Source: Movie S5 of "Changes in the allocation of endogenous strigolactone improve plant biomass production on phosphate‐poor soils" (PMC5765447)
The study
The authors overexpress or remove PDR1, a petunia ABCG-class transporter of strigolactones (plant hormones), and examine hormone transport, shoot and root architecture, root hairs and mycorrhization.

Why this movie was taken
To see whether PDR1-dependent transport may be involved in root hair elongation. Petunia roots were too thick for this imaging, so Arabidopsis thaliana seedlings carrying the same reporters were used. The reporters are pPDR1:nls-YFP (nuclear YFP, PDR1 promoter activity; presumably the yellow signal) and pPIN1:nls-RFP (nuclear RFP, promoter of the auxin transporter PIN1, used as a morphological reference for the vasculature; presumably the red signal). A developing lateral root is filmed by light-sheet fluorescence microscopy. The view looks like one composite of adjoining rectangular fields, not separate conditions. The printed clock runs from 00:00 to 43:30 h, about 15 min per frame if evenly spaced; the caption says 35 h. The last frame is nearly dark. Scale bar present, length not given.

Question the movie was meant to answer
Where and when is each promoter reporter active as the lateral root and its root hairs develop?

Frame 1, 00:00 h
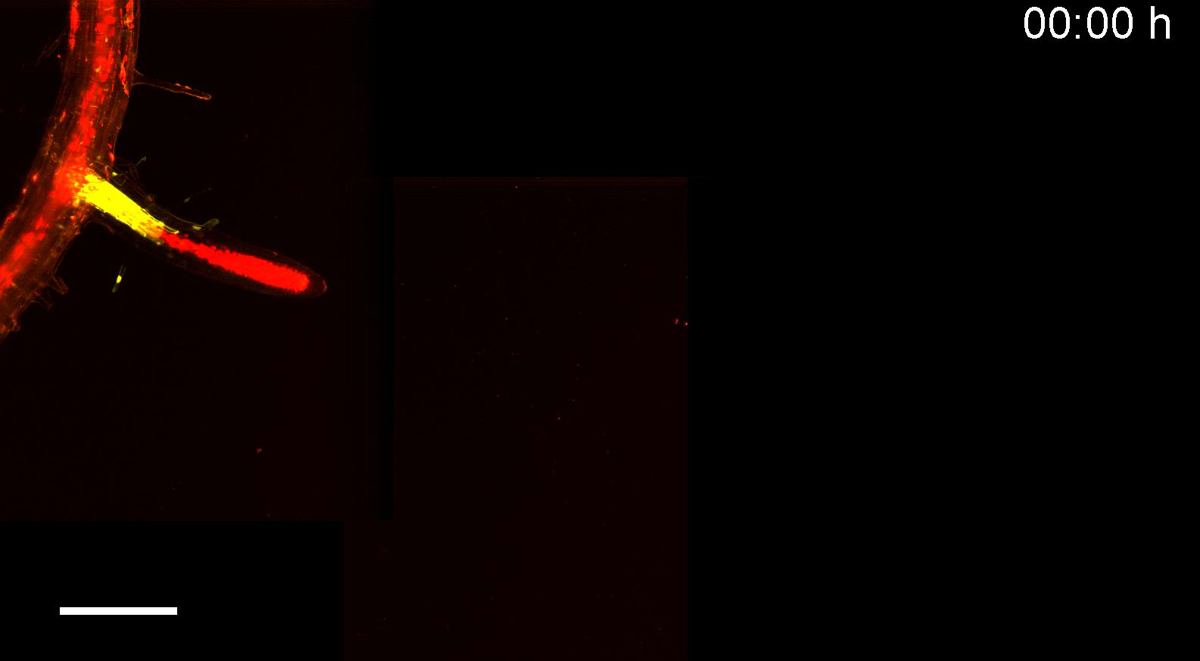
A young Arabidopsis lateral root has emerged from its parent and is growing from a meristem at its tip. That meristem supplies cells that elongate and then differentiate, so distance from the tip roughly reads out cell age: the oldest cells lie at the base, where some epidermal cells put out root hairs by tip growth. PIN1 exports auxin and, in other work, carries it through the stele toward the root tip; PDR1 exports strigolactone in petunia. Here both reporters show promoter activity only, not transporter protein or hormone movement, and the petunia promoter is being read by Arabidopsis cells.

The two promoters already divide the lateral root. pPIN1 is strong in a central core from the meristem back through younger tissue, and it also marks the parent's vasculature. pPDR1 is strong in the older basal part, ending fairly sharply where the pPIN1-dominated core begins; its intense signal could hide PIN1 activity there. A few short hairs flank the base, and a detached-looking hair segment holds a bright, compact spot, probably a pPDR1-positive nucleus in a hair whose base is too dim to see. The test is whether pPDR1 switches on in new cells as they mature and form hairs.

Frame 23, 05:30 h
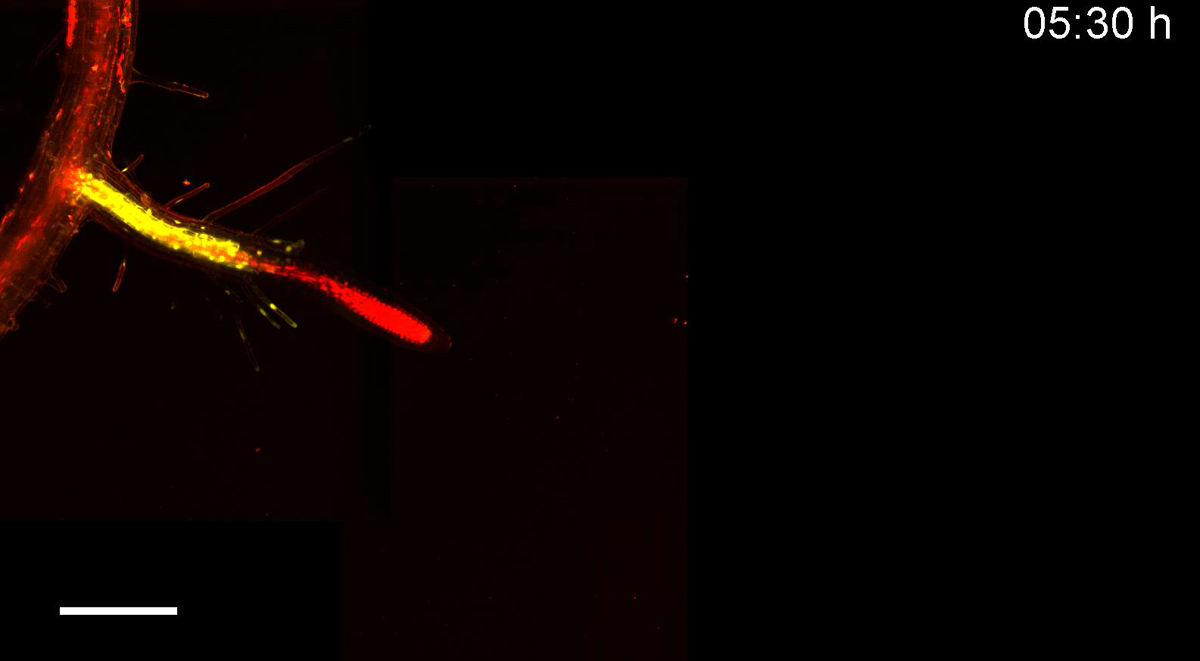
Cells leaving the meristem are elongating and driving the lateral root forward, at a pace that builds up, while pPDR1 activity spreads to younger tissue behind the tip. The tip advances by about 1.1 scale-bar lengths, from under 0.1 per hour in the first two hours to about 0.3 per hour by the end, so root elongation accelerates, perhaps after a slow start on the microscope. The pPDR1 front follows a little more slowly. That front passes the base of the longest hair, which stays put, so new cells are switching the promoter on; stretching of already-positive tissue would not do this. Between front and meristem, pPIN1 nuclei spread into a thinner, sparser core, as expected if the cells are lengthening.

The longest hair grows steadily from a short outgrowth, and a pPDR1-positive spot, probably its nucleus, travels outward behind its tip, as nuclei do in other growing hairs (PMC13596882). From about 03:45 h, new pPDR1-positive hairs extend on the opposite flank, slightly tipward of the central front, so the hair-forming epidermis seems to activate the promoter at or before outgrowth. This timing fits a role in elongation but does not test it.

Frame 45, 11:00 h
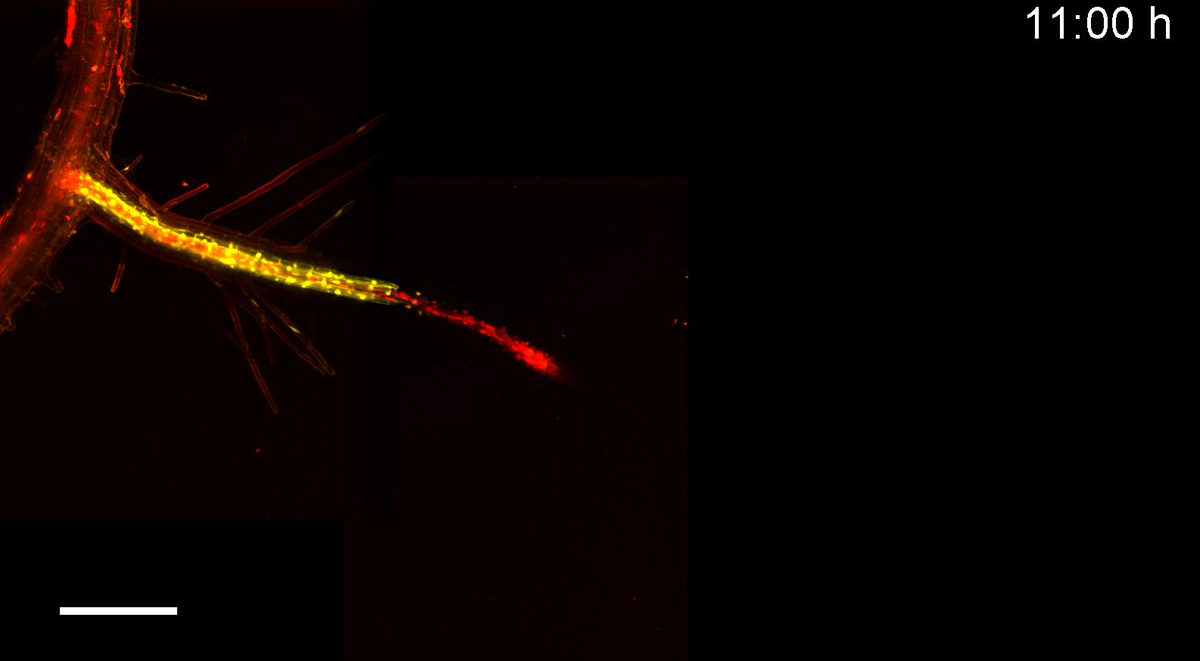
The root hairs that started earlier finish growing while the lateral root keeps elongating ahead of them. Hairs on both flanks lengthen quickly until about 08:15 h, then nearly stop. In one, the pPDR1-positive spot stays near the tip during growth and by 10:00 h has moved back along the shaft, as nuclei do in mature Arabidopsis hairs, supporting its identity as a nucleus. Hair reporter signal also fades, so promoter activity probably drops once growth ends.

The pPDR1 front advances more than a scale-bar length, past these hairs into a stretch with no visible hairs, so activation there does not require outgrowth. Positive nuclei now flank a visible pPIN1 core, suggesting that pPDR1 is active mainly in tissue around the stele and that PIN1 activity persists there.

The tip swings sideways, then bends sharply, through uneven elongation across the root or contact with an obstacle. The shortened meristem at 11:00 h probably reflects the tip leaving the imaged volume.

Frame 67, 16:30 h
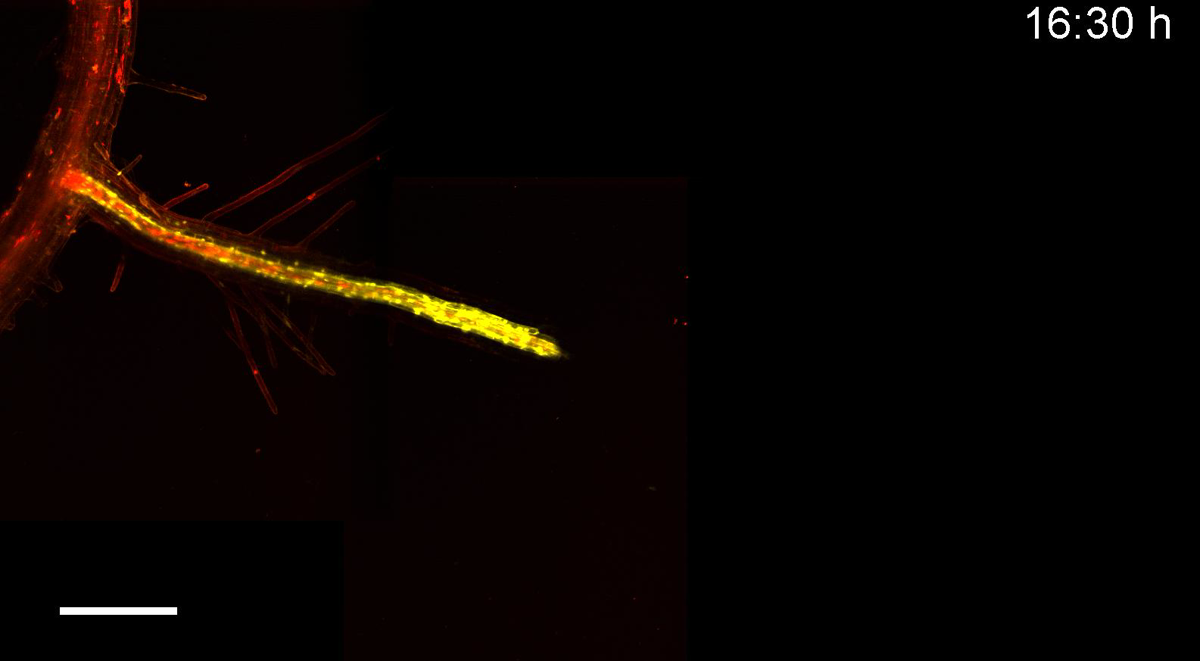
Tissue left behind by the tip is maturing, and pPDR1 activity sweeps through it as a wave. The last of the dense meristem disappears from view between 11:00 and 12:00 h, supporting its exit from the imaged volume. The visible end then barely moves, so it is probably where older tissue leaves the volume. The pPDR1 front still advances more than a scale-bar length, converting the pPIN1-only stretch until it reaches that end by 16:30 h. It is therefore not the meristem that switches pPDR1 on.

Activity peaks just behind the front, in elongated cell files around the pPIN1 core and inside the root's faint outline, probably endodermis or cortex. At a given place it peaks about two to three hours after switch-on and then declines, and both steps reach younger tissue later. A pulse tied to cell age explains that order better than bleaching, which would dim all places together.

One short hair emerges at about 13:00 h, roughly two hours after the front passed its base, and stops at about a fifth of a scale-bar length; the rest of the newly positive stretch shows none. In older hairs that have stopped growing, pPDR1-positive spots, probably nuclei, travel back toward the hair bases by about 14:00 h and fade. Compact spots also appear in the pPIN1 channel; one hair holds two, so at most one is its nucleus.

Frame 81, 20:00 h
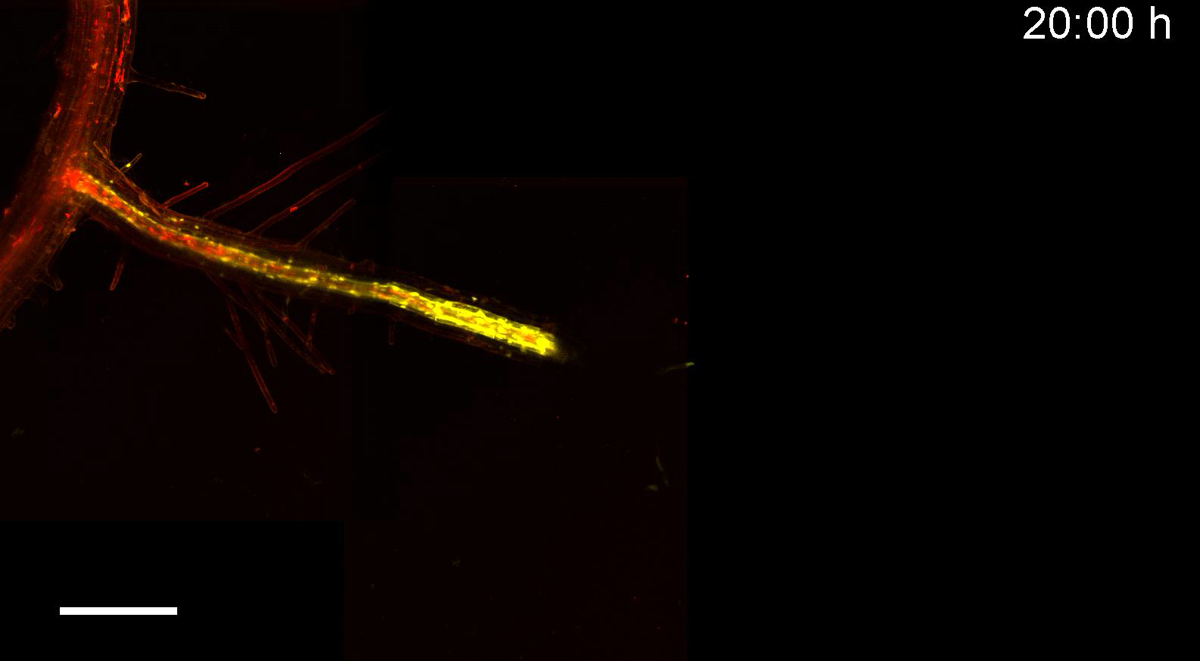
The tissue that completed the pPDR1 wave is now moving past peak activity. The visible end stays put, but pPDR1 nuclei between base and bright end grow sparser and dimmer, exposing more of the pPIN1 core. The decline keeps to the order of the wave: tissue that switched on earlier dims earlier, while the bright end stays near its peak. This strengthens the idea of a maturation-linked pulse, though bleaching could contribute.

No clear new hair emerges along the stretch that became pPDR1-positive; the one short hair there keeps its length. From about 18:30 h, however, scattered pPDR1-positive spots appear outside the central files, probably nuclei of outer tissue. Here, then, activation around the core precedes activation in outer tissue, without visible outgrowth following. Thin pPDR1-positive segments appearing beyond the visible end from about 17:30 h may be hairs of the root portion outside the volume.

Established hairs do not lengthen, yet compact spots in the pPIN1 channel move inside them. In one hair, a larger spot shuttles along the shaft while a smaller one nearer the tip creeps baseward. They are therefore moving contents rather than fixed autofluorescence, but two in one cell cannot both be nuclei, so their signal does not establish PIN1 promoter activity in hairs.

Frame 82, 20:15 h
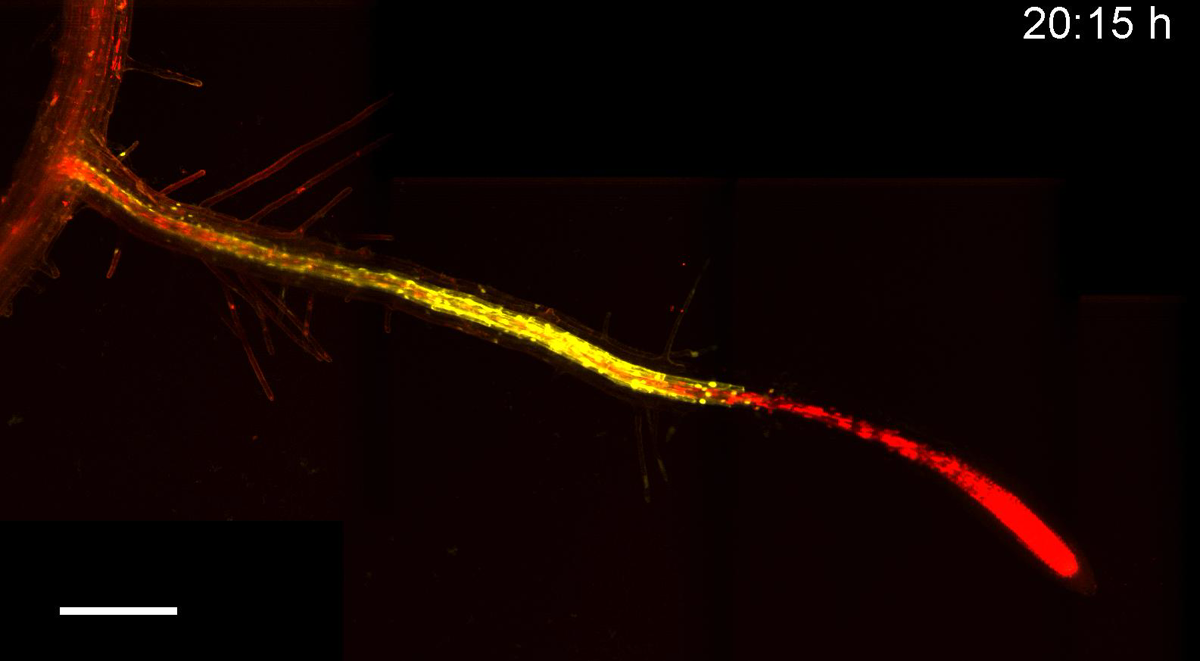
The lateral root has kept growing unseen: its meristem is intact, nearly five scale-bar lengths beyond the previous visible end. This is not 15 minutes of growth, because newly included fields bring hidden tissue back into view and confirm that the tip had left the imaged volume. The thin segments seen earlier beyond the end now join this root as hairs.

The developmental order has persisted. Dense pPIN1-positive nuclei fill the meristem, then thin into a narrow core, probably as cells elongate and vascular tissue matures. pPDR1 is not detectable in the meristem; it begins about three scale-bar lengths back, as separate nuclei around that core, then becomes nearly continuous in older tissue. Peak activity therefore lies some distance behind the true front; the earlier peak at the visible end partly reflected truncation.

Weakly pPDR1-positive hairs are already long close behind this front, so the earlier delay between inner-tissue activation and hair outgrowth is not fixed.

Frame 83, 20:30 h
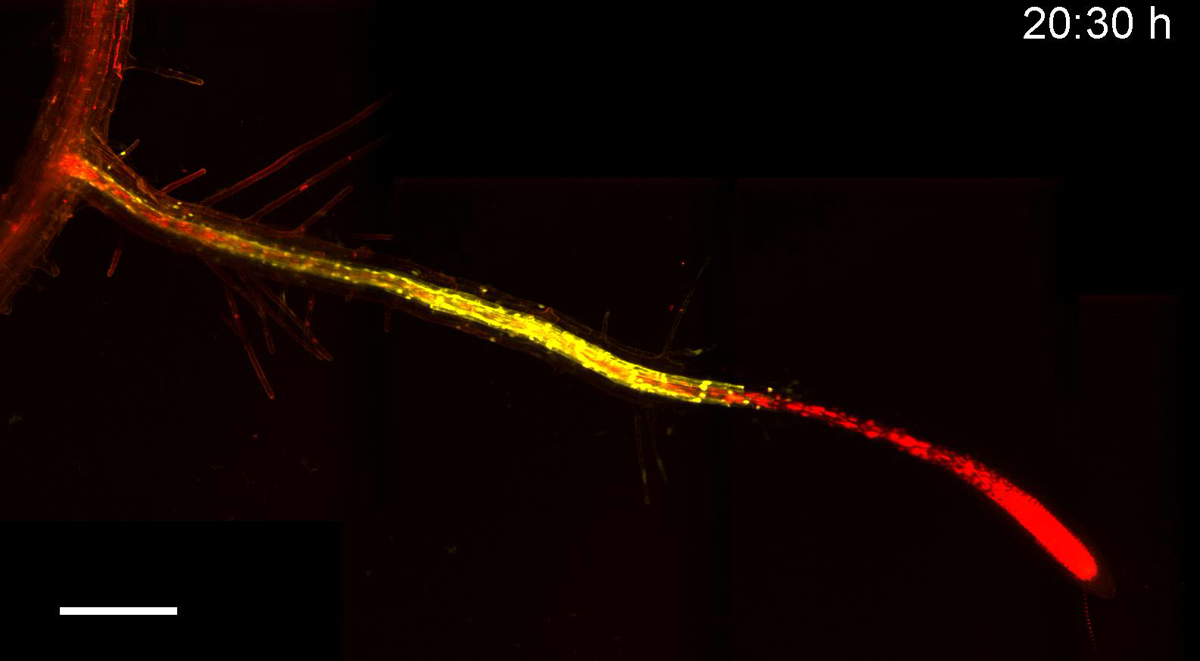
The lateral root is growing by elongating the cells between its meristem and the pPDR1 front. In 15 minutes the dense pPIN1 meristem moves forward by about a sixth of a scale-bar length, pPIN1 nuclei about midway back to the front shift roughly a third as far, and tissue at the front stays put. This graded displacement fits cell expansion rather than drift, probably turgor-driven stretching of loosening walls, and supports the earlier explanation for the thinning pPIN1 core. The tip also moves slightly to one side of its axis, so elongation may be a little uneven across the root.

This pace, about 0.65 scale-bar lengths per hour, is somewhat above the roughly half a length per hour averaged while the tip was out of sight, and about three times the average of the first 5.5 h, so growth has accelerated.

The pPDR1 front shows no clear advance over this single interval and the hairs hold their length. The pPIN1-positive core is already almost stationary for a third to half of a scale-bar length tipward of the front. Activation therefore appears to follow exit from rapid growth, though one interval cannot establish that.

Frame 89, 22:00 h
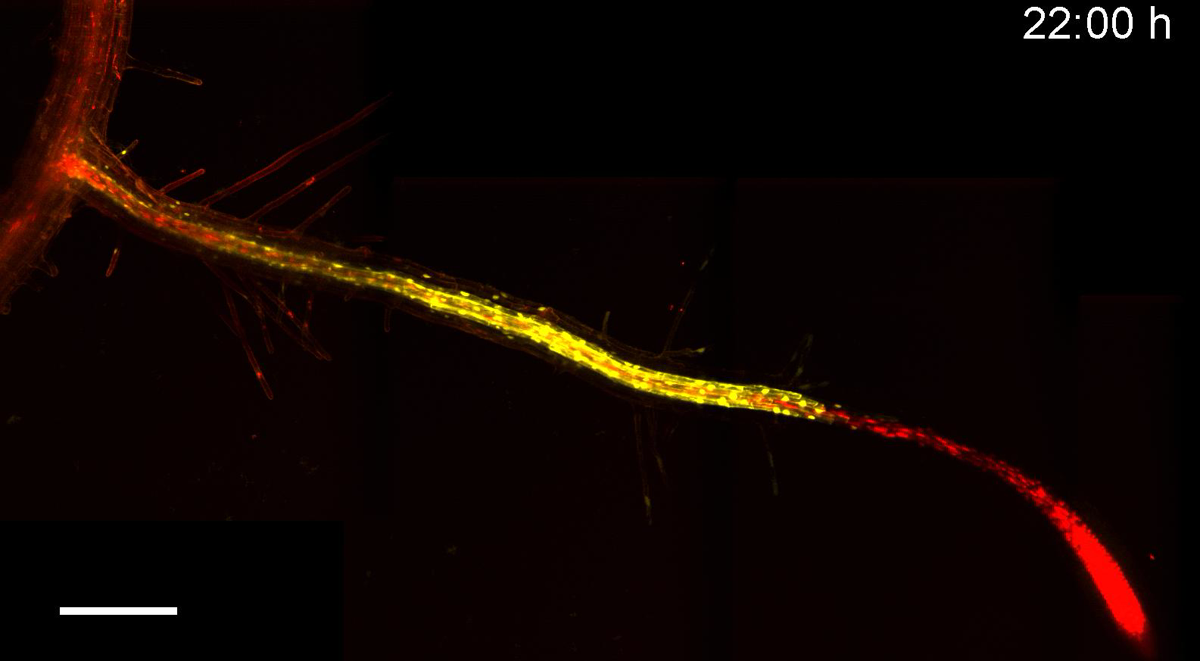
The lateral root is extending in near steady state: growth carries the meristem forward, and maturation follows at a similar pace. The tip advances steadily until 21:45 h, then appears stalled and tapered although its rear edge still moves, so it is probably leaving the imaged volume again. The growing end also turns progressively; gravitropism is possible, but the gravity direction is not given.

The pPDR1 front now advances about two-thirds of a scale-bar length, correcting the impression of a stationary front. Individual nuclei brighten around the pPIN1 core and stay nearly in place while new ones light up tipward. Thus successive cells activate pPDR1 as they stop elongating, strengthening that link.

Hairs grow close behind the front. New ones extend on both flanks, where pPDR1-positive spots had appeared outside the core on one side, and a slightly older hair lengthens with a bright spot near its end, probably its nucleus. The oldest hairs stay unchanged. Activation and hair growth therefore coincide here, without showing that PDR1 drives elongation.

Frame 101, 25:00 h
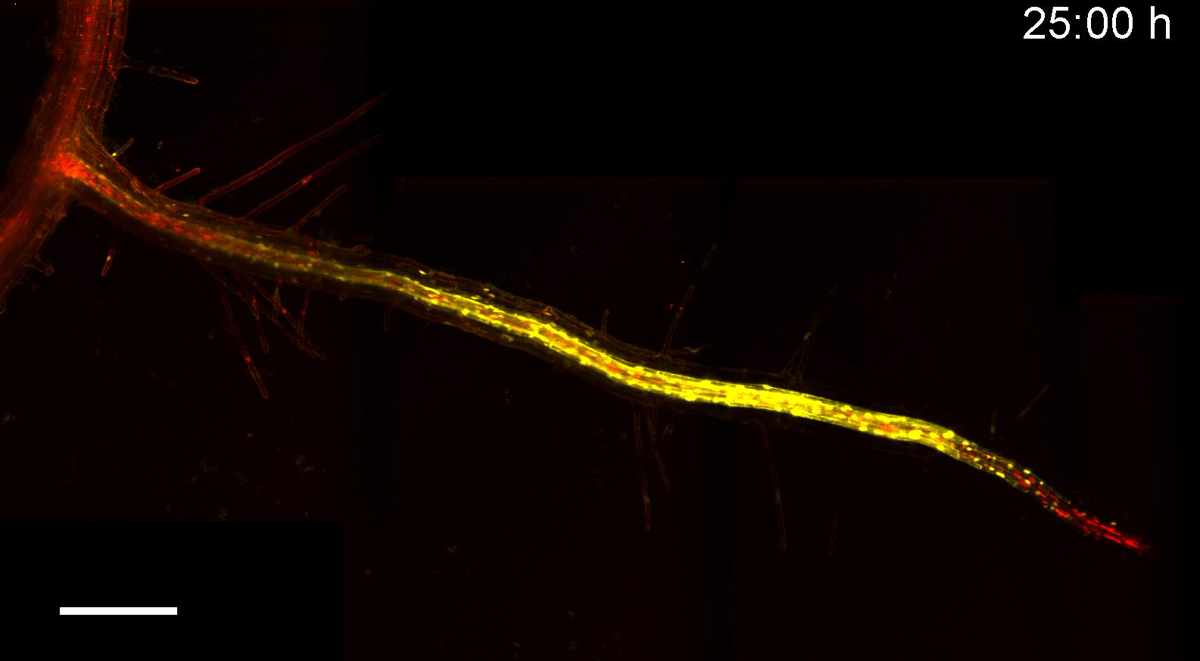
The maturation wave is following the lateral root's growing end, as successive cells activate pPDR1 and then strengthen its expression. The dense pPIN1 meristem passes out of view between 22:00 and about 23:30 h, leaving elongated, sparser pPIN1 nuclei behind. Around this core, separate pPDR1 nuclei light up progressively tipward, and the front advances about two scale-bar lengths. Behind it, isolated nuclei become a nearly continuous sheath within roughly an hour or two, suggesting that more cells switch on and reporter accumulates.

Young hairs slightly behind the front lengthen on both flanks, then slow, while older ones hold their length. From about 24:00 h, new pPDR1-positive hair segments appear beside the newly activated stretch, and by 25:00 h small positive spots, probably outer-tissue nuclei, lie outside the core ahead of the sheath. Activation and hair growth therefore still travel together.

The once-curved young portion shifts sideways and straightens, perhaps through uneven elongation or forces on the unseen tip.

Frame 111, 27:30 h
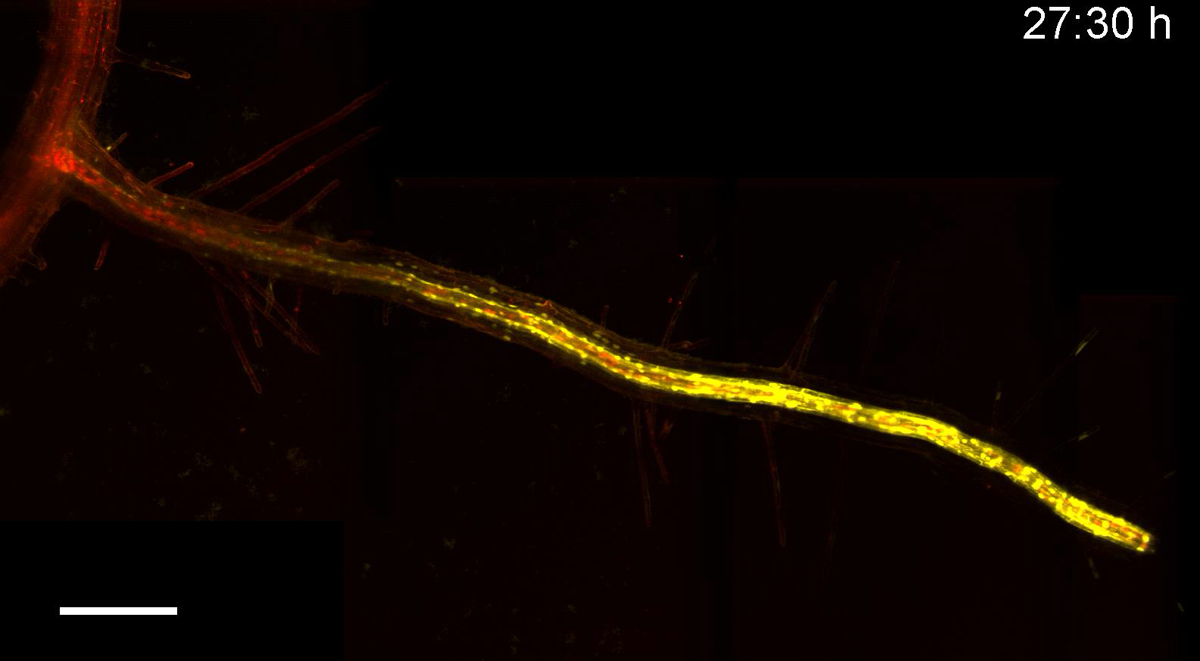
The last stretch of the lateral root still in view matures through the pPDR1 switch-on. Separate pPDR1-positive nuclei, already scattered around the pPIN1 core, multiply tipward and reach the visible end by about 26:15 h. They then brighten and merge into a nearly continuous sheath by 27:00–27:30 h. This sheath advances nearly two scale-bar lengths while the visible end stays put, so resident cells are activating the promoter rather than positive tissue moving in. The sheath increasingly hides the pPIN1 core, so the core's apparent loss there need not mean that PIN1 promoter activity has fallen.

Hairs mature alongside. One pPDR1-positive hair beside this stretch lengthens until about 27:00 h, with a spot, probably its nucleus, following behind its tip, then nearly stops; others appear from about 26:15 h on both flanks and extend outward. Positive segments beyond the visible end probably belong to hairs on the unseen, younger root.

Toward the base, established hairs hold their length and the sheath thins, again exposing the core, which fits a transient expression peak, though bleaching remains possible.

